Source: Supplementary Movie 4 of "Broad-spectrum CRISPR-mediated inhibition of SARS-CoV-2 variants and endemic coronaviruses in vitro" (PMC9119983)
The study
The authors use lentivirus or lipid nanoparticles to give cultured cells the RNA-cutting enzyme Cas13d and guide RNAs (crRNAs) matching coronavirus RNA, infect the cells, and test what this does to the virus and to the cells.

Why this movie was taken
It is one of four time-lapse movies following cell death after infection with the common-cold coronavirus HCoV-229E. The cells are MRC-5 human lung fibroblasts transduced with NLS-Cas13d and crRNA N20, which targets the viral N gene, and infected with 229E at an MOI of 0.01. The companion movies show uninfected cells, infected cells without Cas13d, and infected cells with Cas13d and a non-targeting crRNA. Single panel, brightfield (grey) with fluorescence overlay, Incucyte live imaging. Green: Cytotox Green Dye, marking dead cells. Red: cells expressing mCherry-P2A-NLS-Cas13d; it marks expressing cells. The printed clock runs from 0 to 5 days; the methods give one scan every 3 h, but the frame count suggests about 2 h per frame. Whether clock zero is exactly the time of infection is not stated. Scale bar 400 µm; field 0.80 x 0.65 mm.

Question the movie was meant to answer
How do the number and appearance of the cells, and the green dead-cell signal, change or not change over five days in this infected culture?

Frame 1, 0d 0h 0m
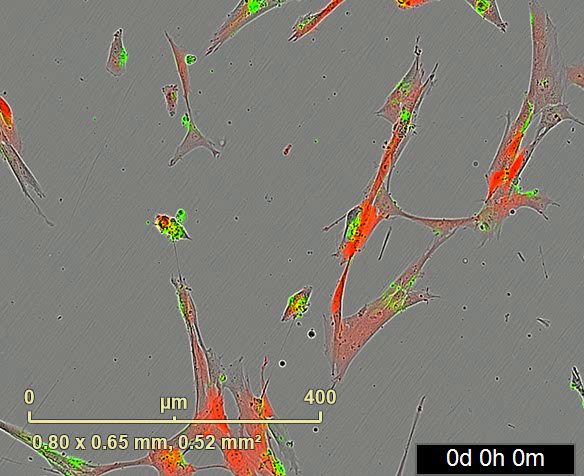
MRC-5 cells are adherent human lung fibroblasts that normally spread, crawl and divide until they form aligned sheets. HCoV-229E enters through aminopeptidase N and copies its RNA genome in the cytoplasm. At an MOI of 0.01 only about one cell in a hundred should be infected at first, so widespread death would require successive rounds of spread. The N gene lies near the genome's 3' end, and its sequence is shared by the genome and all the nested subgenomic mRNAs, so N20 could direct Cas13d against every one of them. Whether an NLS-tagged enzyme reaches enough cytoplasmic RNA to protect the cells is part of the test, because its crRNA is held mainly in the nucleus in other work (PMC11015019). P2A separates mCherry from Cas13d, so mCherry reports expression, not where the enzyme sits.

The culture starts sparse and mostly viable: fibroblasts are flat and spindle-shaped or branched, touching through long processes, with about two-thirds of the substrate bare. mCherry varies greatly from cell to cell, so Cas13d dose probably does too. Cytotox is patchy and granular, in spread cells and on a few small, compact bodies, and does not fill nuclei. The compact bodies could be poorly spread living cells carrying labelled material as well as dying ones. The other Cas13d-transduced culture starts with similar patches while the two untransduced cultures have far fewer, so this signal probably comes with transduction, not with virus. This is the baseline for later death.

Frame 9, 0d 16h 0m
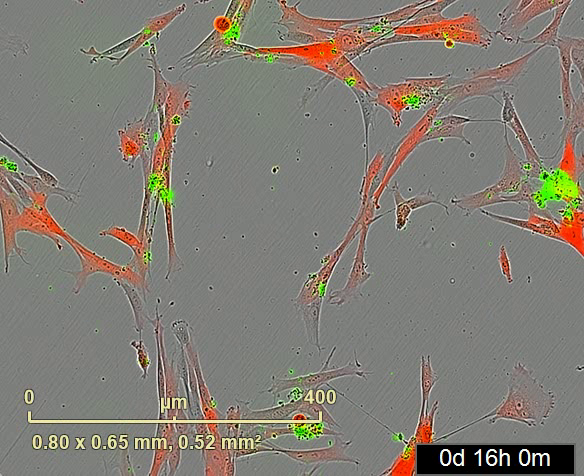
The fibroblasts are settling in and crawling, not dying en masse. They dissolve and remake their contacts within hours, gathering into aligned strands, and cell coverage rises from roughly 30% to 45% of the field. Migration into the field and division could both contribute. At least two compact, Cytotox-speckled bodies lengthen and join neighbours, so they are live cells carrying labelled material. A rounded mCherry-positive cell at the upper edge, without obvious Cytotox filling, could be in mitosis or detaching.

Cytotox concentrates in one cluster at a cell junction, growing from about 6 h to 14 h and still bright at 16 h. Its dark granules and the spread mCherry-positive cells around it suggest that fibroblasts are sweeping debris together, and perhaps engulfing it, though a cell may also have died there. Death is not spreading to neighbours. At this low MOI only early rounds of viral spread are likely by now, so survival does not yet show Cas13d protection.

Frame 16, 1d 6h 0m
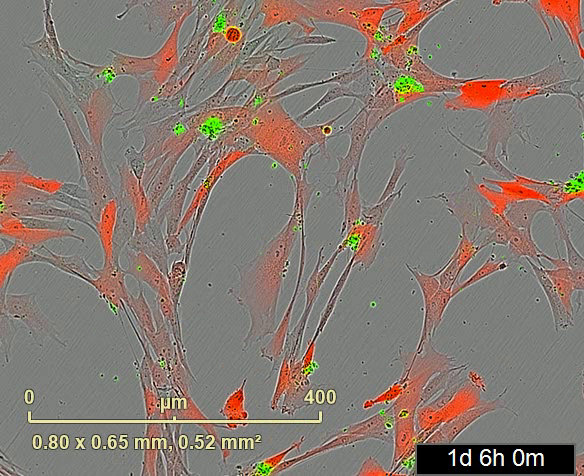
The culture is expanding instead of being lost. Fibroblast coverage rises clearly between 16 h and 30 h, from about 45% to 65% of the field, and cells pack into aligned streams around shrinking bare gaps. Migration contributes, and some cells that round up for only a scan or two may be dividing, though clear daughter pairs are hard to follow.

The rounded mCherry-positive cell near the upper edge stays round for the full 14 h, which is too long for a normal mitosis. It never fills with Cytotox, so its membrane is probably intact; it may be loosely attached, arrested or slowly dying.

Cytotox stays in granular clusters that travel with the moving strands. The brightest one mostly leaves the field, so its apparent decline is not clearance. A first local death is probable at one upper junction: an mCherry-positive region is already studded with dark granules at 26 h, rounded mCherry-positive bodies gather there at 28 h, and a Cytotox patch about 30 µm across fills the spot at 30 h, although swept-in debris could add to it. Neighbours stay spread. Further viral rounds are possible by now, but no wave of death is visible, including among dim mCherry cells.

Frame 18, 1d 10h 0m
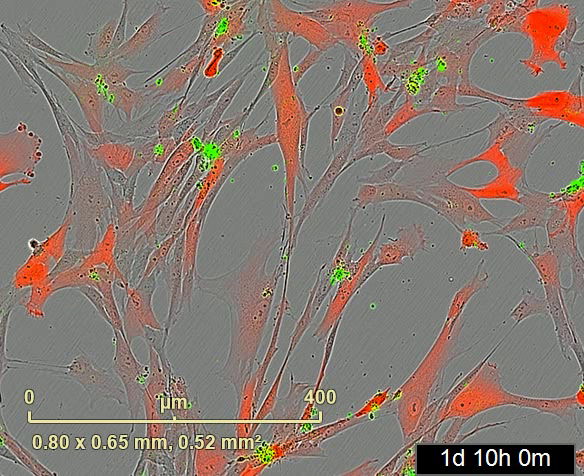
The fibroblasts keep building a network, with no spreading death. To the right of centre, cells change shape within 2 h and push lamellae and long processes across the substrate, linking strands that were separate at 30 h. Two rounded, mCherry-dim cells appear side by side at 32 h and are no longer round at 34 h, the best candidate division so far.

Below the new bridge, an mCherry-positive cell contracts from branched to star-shaped, then to a compact, granular body. Cytotox is limited to a speck, so its membrane is probably largely intact: reversible contraction fits as well as early apoptosis, and neighbours remain spread.

The long-rounded mCherry cell near the upper edge is still round at 32 h but draws out into a dumbbell by 34 h without filling with Cytotox, so it was perhaps loosely attached and is alive. Existing Cytotox clusters shift and fragment more than they expand.

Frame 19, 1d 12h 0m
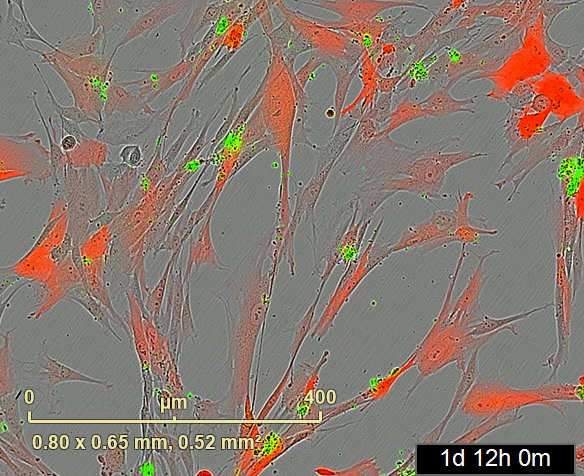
The fibroblasts are still remodelling their network rather than dying. The bridge right of centre has come apart within 2 h: the bright mCherry cell that spanned it has apparently pulled back to join other bright cells at the upper right, while neighbours on both sides end in tapered or forked processes bordering newly bare substrate. Actomyosin tension probably outpulled weak adhesions; the cells stay spread and Cytotox-negative, so the gap reflects movement, not loss.

What appears to be the compact cell below the bridge has re-extended several processes and touches a neighbour, carrying only Cytotox specks, so its contraction was reversible.

In the left-hand strand, two mCherry-dim cells have rounded up without Cytotox, perhaps for mitosis, though early detachment is possible until daughters appear. The Cytotox cluster at the right edge shows more area, but it is granular and partly moving into view, so collected debris explains it as well as a new death.

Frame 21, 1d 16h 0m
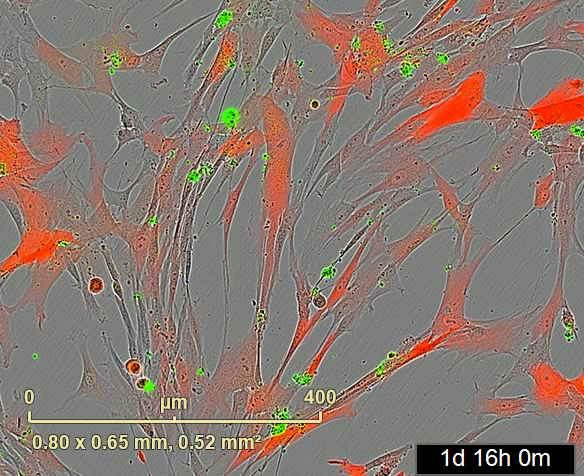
The fibroblasts repair the gap almost as fast as they opened it. Very bright mCherry cells at the upper right send forked processes toward the central strand by 38 h, and by 40 h one has become a long spindle aligned with its neighbours, while dimmer cells spread across the bare substrate. The formerly compact cell is now probably the elongated one linking strands beside this gap, supporting the view that it never died. High reporter expression has not stopped these cells moving.

The two rounded cells in the left-hand strand are no longer round at 38 h, and no matching Cytotox-filled corpses appear, so brief mitotic rounding is plausible, though daughters cannot be traced. New round cells appear at 40 h, including a close pair lower in that strand; Cytotox beside one leaves division and early death both possible.

The right-edge Cytotox cluster breaks into smaller patches, favouring moving debris over a new death. The central cluster has compacted into a ball, perhaps a corpse or gathered debris, but its neighbours stay spread.

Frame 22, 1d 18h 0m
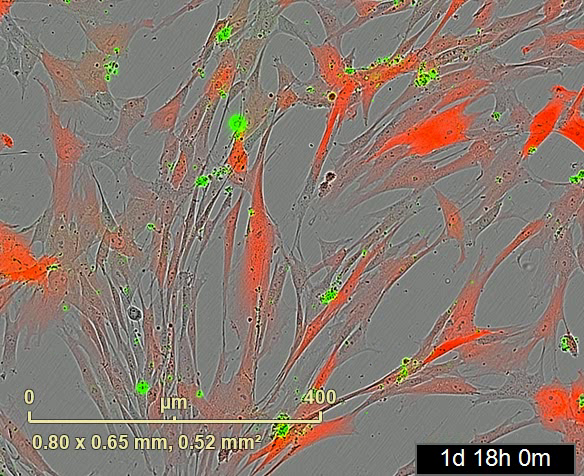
The fibroblasts keep migrating and aligning, and their movement opens new bare ground while isolated cells round up. The long mCherry cell left of the central gap slides its body down its strand, drawing out a thin tail as its rear retracts. Across the gap, a very bright mCherry cell shortens and broadens, with forked processes extending along its dimmer neighbours. The wider gap thus probably reflects contraction and migration, not cell loss.

The round cells seen at 40 h, including the close pair in the left-hand strand, are no longer round, and no new Cytotox-filled bodies replace them, so brief mitotic rounding remains plausible. The compact, bright Cytotox body where the pair was had already filled with dye beside them at 40 h and has barely moved, so it is older debris or a corpse and not one of the pair.

Two small, dark, granular bodies appear at the gap's edge without Cytotox, perhaps new daughters or early apoptotic fragments. Neighbours stay spread, so losses remain scattered. The infected companion cultures without Cas13d or with a non-targeting guide are also largely spread at about this time, so survival so far says nothing about protection.

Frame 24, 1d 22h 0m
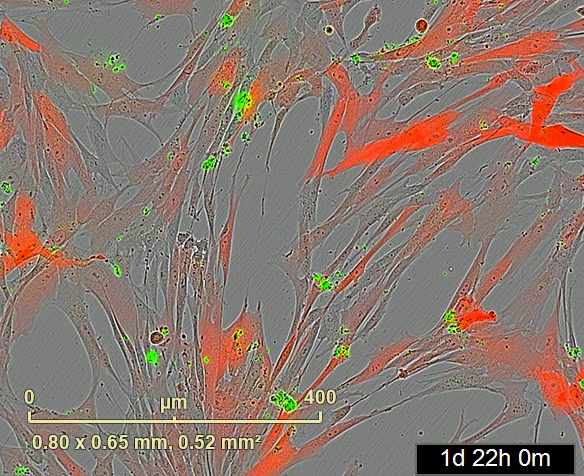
The fibroblasts are still remodelling rather than dying as a population. The long mCherry cell left of the central gap completes its slide: its thin tail retracts and its body broadens at the strand's base, leaving substrate bare. Across the gap, the very bright mCherry cell lengthens again along its neighbours, and others at the right edge form a new junction. High reporter expression still permits rapid shape change.

Isolated cells look more stressed. A bright mCherry cell in the lower-right network contracts progressively into a lumpy body, and a crumpled, granular cluster appears in the left-hand strand. Neither fills with Cytotox, so early apoptosis is possible, but so is reversible contraction, as seen before.

The compact Cytotox body low in that strand keeps its size and is carried about 40 µm along it, as expected of an old corpse or debris ball in a moving strand. The central ball becomes irregular against a moving mCherry cell, perhaps debris being dragged or engulfed. The two dark bodies at the gap disappear by 44 h, leaving their fate unresolved.

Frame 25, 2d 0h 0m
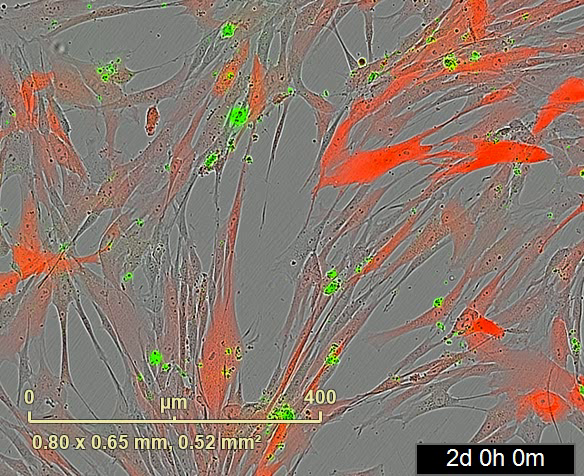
The fibroblasts are still pulling junctions apart and rebuilding them, without a wave of death. The very bright mCherry cells that met near the right edge have separated within 2 h: one draws back toward the edge with a tapered tail, while the other shortens into a broad body and sends fine forked processes toward its bright neighbour. Below the gap's right side, a dimmer cell spreads a fan-ended process over bare substrate.

The crumpled cluster in the left-hand strand is gone, with elongated cells and no Cytotox-filled corpse in its place, so reversible contraction or mitotic rounding now looks likelier than apoptosis. The lumpy lower-right mCherry cell stays compact but unfilled.

New stress candidates are a compact, granular mCherry-positive body at upper left and a crumpled, mCherry-dim cell beside the separated pair. Cytotox only speckles the latter's border, so neither is a confirmed death. Two days in, Cytotox remains mostly in the existing clusters, including the probable corpse low in the left-hand strand.

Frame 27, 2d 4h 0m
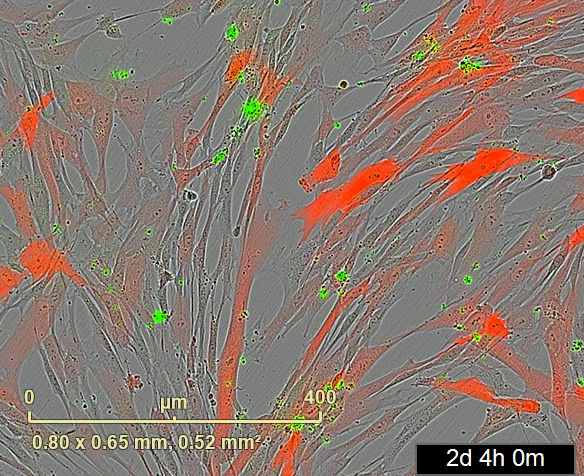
The fibroblasts are now closing the central gap from both sides. The long mCherry cell on its left, which had slid to the base of its strand, reverses: its body stretches back up and, by 52 h, ends in a broad, thin lamella leaning into the gap. The very bright mCherry cell opposite loses its fine links to its bright neighbour and advances with a ragged, spreading front. Actin-driven protrusion with rear retraction probably powers both. Lower right, a flat, bright mCherry cell draws out into a spindle.

Rounding remains brief and scattered: a round mCherry cell in the central strand at 50 h is gone by 52 h without an obvious Cytotox-filled corpse. The crumpled cell near the right edge has probably become the compact, granular body there, and a knobbly mCherry body appears low in the left-hand strand. Both could be early apoptosis, but neither fills with Cytotox. The probable corpse in that strand moves upward, apparently carried by living cells. Still no wave of death is visible.

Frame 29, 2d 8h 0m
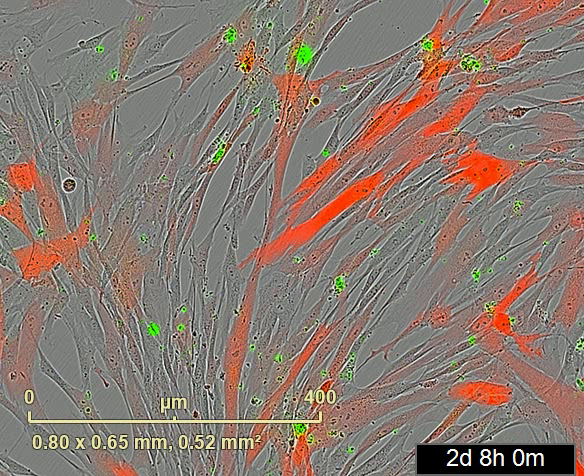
The fibroblasts have partly bridged the central gap. The very bright mCherry cell on its right stretches into a long spindle, and its front now meets the mCherry strand opposite. That strand's broad lamella narrows as its cells align upward. This looks like migration followed by contact alignment, turning open ground into narrower slits.

Most stressed cells recover or leave no corpse. The right-edge granular body and the knobbly body low in the left-hand strand, which I suggested might be early apoptosis, are no longer recognisable, and no Cytotox-filled corpse replaces either. A dark round body beside the gap at 54 h is also gone by 56 h. The lumpy lower-right cell appears to have re-extended arms, though a neighbour may contribute.

The best new death candidate is an mCherry cell near the top centre, now crumpled and granular with Cytotox overlapping it; gathered debris could contribute. The bright central Cytotox ball travels about 100 µm, probably towed by living cells. Death remains local.

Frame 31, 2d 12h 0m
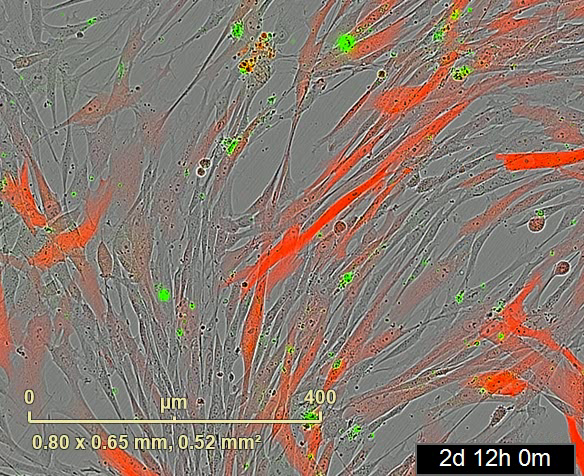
The crumpled mCherry cell near the top centre is now probably a genuine local death. It breaks into scattered granules and blebs by 58 h, and by 60 h these lie as a loose cluster partly labelled by Cytotox. Its neighbours remain spread. Fragmentation suits apoptosis, but the cause, whether virus, Cas13d or ordinary loss, cannot be told.

Elsewhere, several cells round up between 58 and 60 h: a touching pair left of the central gap, one in the central strand and two near the right edge. None fills with Cytotox, so mitosis, perhaps with new daughters in the pair, fits as well as detachment; the next scans should distinguish them.

The fibroblasts still pull on one another. The upper part of the left-hand mCherry strand at the gap thins into a taut cable, while the very bright cell opposite elongates further. Near the right edge, another bright cell loses its ragged front and retreats as a narrow spindle. Living cells apparently carry both bright Cytotox bodies 50–60 µm without neighbours dying.

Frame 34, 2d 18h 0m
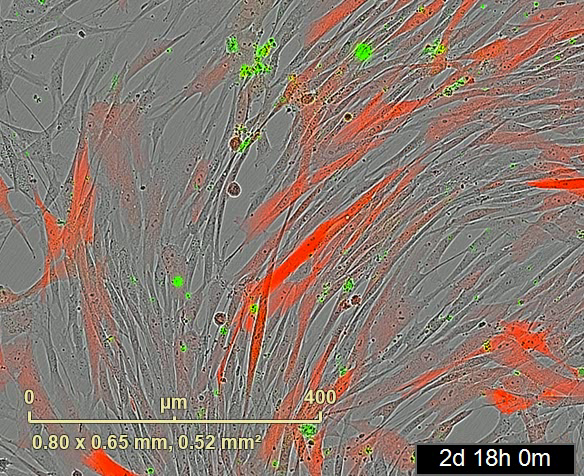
The fibroblasts keep closing ground, and one local death runs to completion. The fragmented cell near the top centre loses its mCherry while Cytotox spreads through its granules by 62–64 h. Apoptotic bodies left uncleared probably lost membrane integrity, so protein leaked out and dye entered (secondary necrosis). Neighbours remain spread.

The rounded cells of 60 h mostly resolve without a corpse: the touching pair and the two near the right edge are gone by 62 h, while a round cell remains in the central strand until then. This favours mitosis or brief rounding over death. New round cells, including a close pair, appear at 66 h; none is filled with Cytotox.

In the central gap, an mCherry cell pushes a broad lamella across by 64 h and aligns with its neighbours by 66 h, as dimmer cells fill in behind. Bright cells at the left edge instead draw into a column, opening bare substrate, probably by contraction. Dim and bright cells alike survive, so nothing yet ties survival to Cas13d dose.

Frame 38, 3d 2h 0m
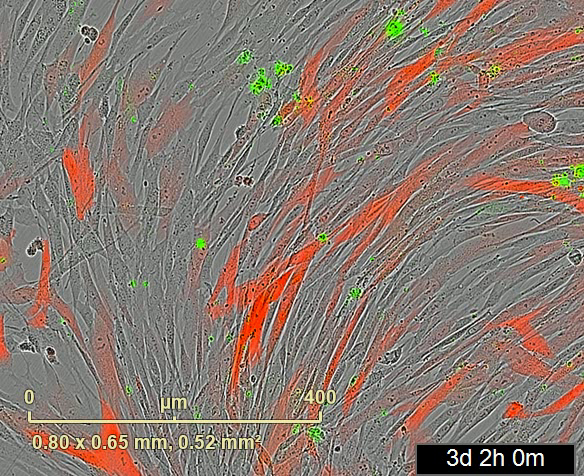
The fibroblasts are becoming nearly confluent while deaths stay local. Dimmer cells spread over the bare substrate at upper left and in the central gap, and neighbours align in tight streams. Migration and probably division both contribute.

The strongest death candidate is at the right edge: a very bright mCherry cell turns dark and granular by 68–70 h, and bright Cytotox clusters occupy that place by 72 h. It probably fragmented and lost membrane integrity, although debris entering from outside the field remains possible. Adjacent mCherry cells stay spread, so even if virus caused it, no expanding focus is visible.

The round cells of 66 h, including the close pair, resolve by 68 h without obvious corpses. A large round cell at lower left and granular paired bodies near the centre come and go around 72 h, fitting mitosis and blebbing daughters. More dark, lumpy, Cytotox-negative bodies are present at 74 h; new daughters and early apoptosis are both possible. Older Cytotox clusters mainly travel with living cells.

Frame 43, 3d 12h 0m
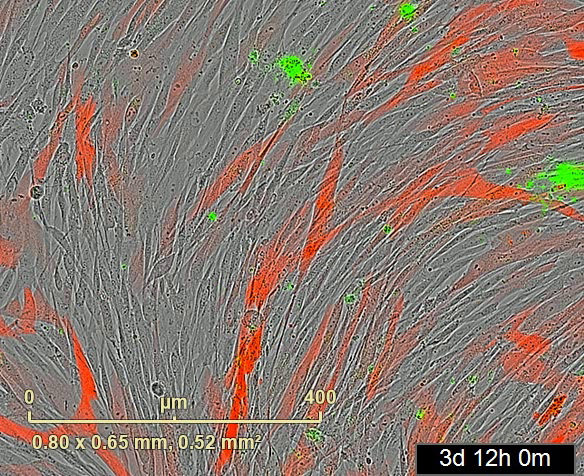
The fibroblasts now form an almost continuous sheet, and losses remain local 3.5 days in. Cells fill most of the remaining slits and align in curved streams, mainly through migration and contact alignment, probably with some division. The bright mCherry cells in the centre change from a branched tangle into a narrower, aligned column.

The right-edge Cytotox patch enlarges abruptly by 76 h, then stays bright but confined. This strengthens the case for a local death with progressive membrane rupture, although incoming debris could contribute. An adjacent mCherry cell stays spread. At top centre, older clusters coalesce by 80 h, probably gathered by surrounding cells.

Most dark bodies from 74 h resolve without Cytotox-filled corpses. The large oval cell at upper right becomes a lumpy, possibly paired body at 76 h and is gone by 78 h, fitting mitosis. At lower right, an mCherry cell crumples into dark granules by 84 h: a new, Cytotox-negative apoptosis candidate.

The companion cultures make this survival meaningful. By this hour infected cells without Cas13d have mostly rounded up and left wide bare areas, and with Cas13d and the non-targeting guide few cells remain spread. Survival therefore goes with the N20 guide, not with Cas13d expression alone, though each condition is one field and infection here is not shown directly.

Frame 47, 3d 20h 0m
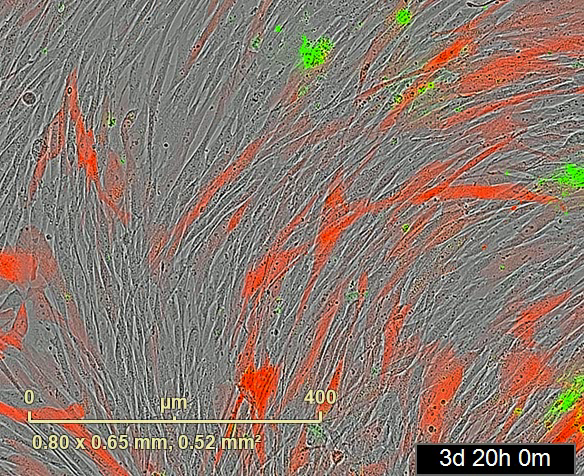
The fibroblasts keep a confluent, aligned sheet almost four days in, while individual mCherry cells die within it. The crumpled cell at lower right that I flagged as an apoptosis candidate is now probably a real death: it stays dark and granular at 86 h, gains Cytotox from about 88 h, and a bright Cytotox patch lies there by 92 h. Late membrane rupture after fragmentation fits, although some labelled debris may have come from beyond the field.

A smaller body at upper right runs a similar course faster. It is compact and mCherry-positive at 86 h, carries both signals at 88 h and mainly Cytotox at 90 h; granules scattered along the nearby strand at 92 h may be its remains. By contrast, a rounded mCherry cell left of centre apparently re-elongates by 92 h without Cytotox.

Low in the centre, bright cells contract from a column into a star-shaped body, so far unlabelled. Surrounding cells close ranks rather than dying, so no infectious focus is visibly expanding.

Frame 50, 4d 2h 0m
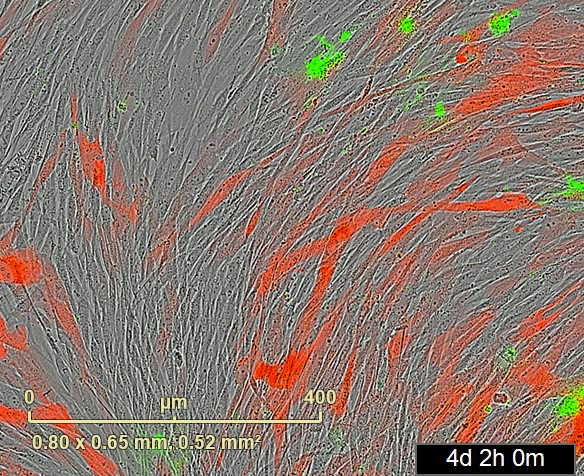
The fibroblasts remain a confluent, living sheet at just over four days, with slow sliding and realignment interrupted by small, fast deaths. The clearest is at the upper right: a rounded, granular body appears at the top edge at 94 h, fills with Cytotox by 96 h, and is a compact corpse by 98 h, though it may have begun dying outside the field. Nearby, a bright mCherry spindle shortens over the interval into a lumpy body, still largely Cytotox-negative, so it is a new apoptosis candidate. Scattered Cytotox granules beside it have gathered into one clump. A diffuse Cytotox patch also appears at the lower edge, perhaps from a lysed cell or swept-in debris.

The star-shaped cell cluster low in the centre broadens again without Cytotox, so that contraction was not death. A round cell left of centre at 96 h shows a dark central band, suggesting a metaphase plate, and is no longer round at 98 h; division probably continues. Several losses now cluster at the upper right, but intact neighbours argue against an expanding lytic focus so far.

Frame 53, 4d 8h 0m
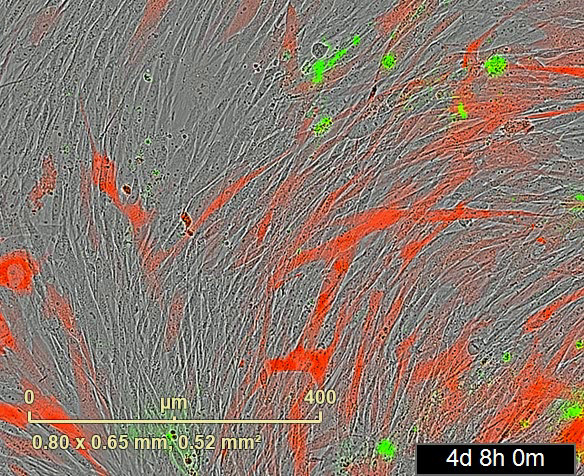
The fibroblasts hold their aligned, confluent sheet, but scattered losses are becoming somewhat more frequent. A new death is likely near the lower edge: a compact body takes up Cytotox by 102 h and is a bright corpse at 104 h, quick enough to suggest membrane rupture. Left of centre, two mCherry-positive bodies darken and shrink from 100 h, one collapsing from a thin spindle into a lobed remnant. Both remain largely Cytotox-negative, as in apoptosis before membrane failure. mCherry cells at the left and upper right also turn granular by 104 h, but could recover.

Brief rounding continues too: a figure-eight pair near the left edge at 100 h is gone at 102 h, resembling late mitosis. The lumpy upper-right apoptosis candidate is unresolved: it shrinks to a small mCherry body by 102 h, and at 104 h a tapered bright cell occupies its place. It may have re-extended, or a bright neighbour may have moved over it; no Cytotox-filled corpse appears there. At top centre the Cytotox cluster splits and part drifts away, redistributing old debris. Surrounding cells stay spread, so no lytic focus is evident; the cause of individual losses remains unknown.

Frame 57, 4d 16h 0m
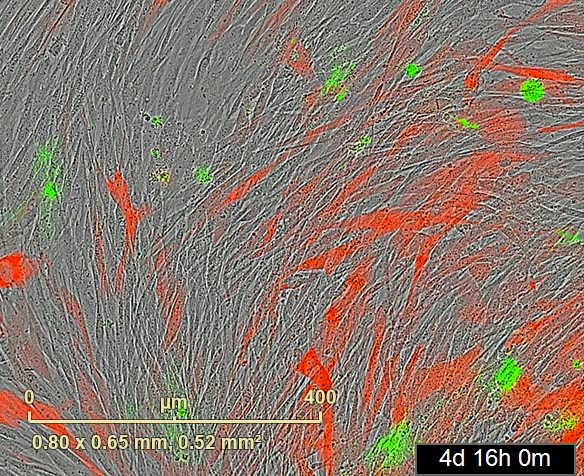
Most of the fibroblast sheet stays spread and aligned, while several flagged mCherry cells complete their deaths. Left of centre, the lobed remnant fills with Cytotox and loses mCherry by 106 h; its smaller companion gains Cytotox more gradually and still carries both signals at 112 h. The granular cell near the left edge, which I said might recover, also loses mCherry by 106 h as Cytotox appears and then strengthens. Late membrane rupture would let protein leak out and dye bind nucleic acid.

At lower right, a Cytotox speck grows steadily into a large patch over 8 h, and the corpse at the lower edge broadens. This could be progressive lysis, additional dying cells or gathering debris; nearby mCherry cells stay spread.

A dim mCherry cell right of centre rounds up at 110 h with a dark central band, probably a metaphase plate, and is no longer round at 112 h. So proliferation probably continues alongside the rising scattered losses, whose cause remains unresolved.

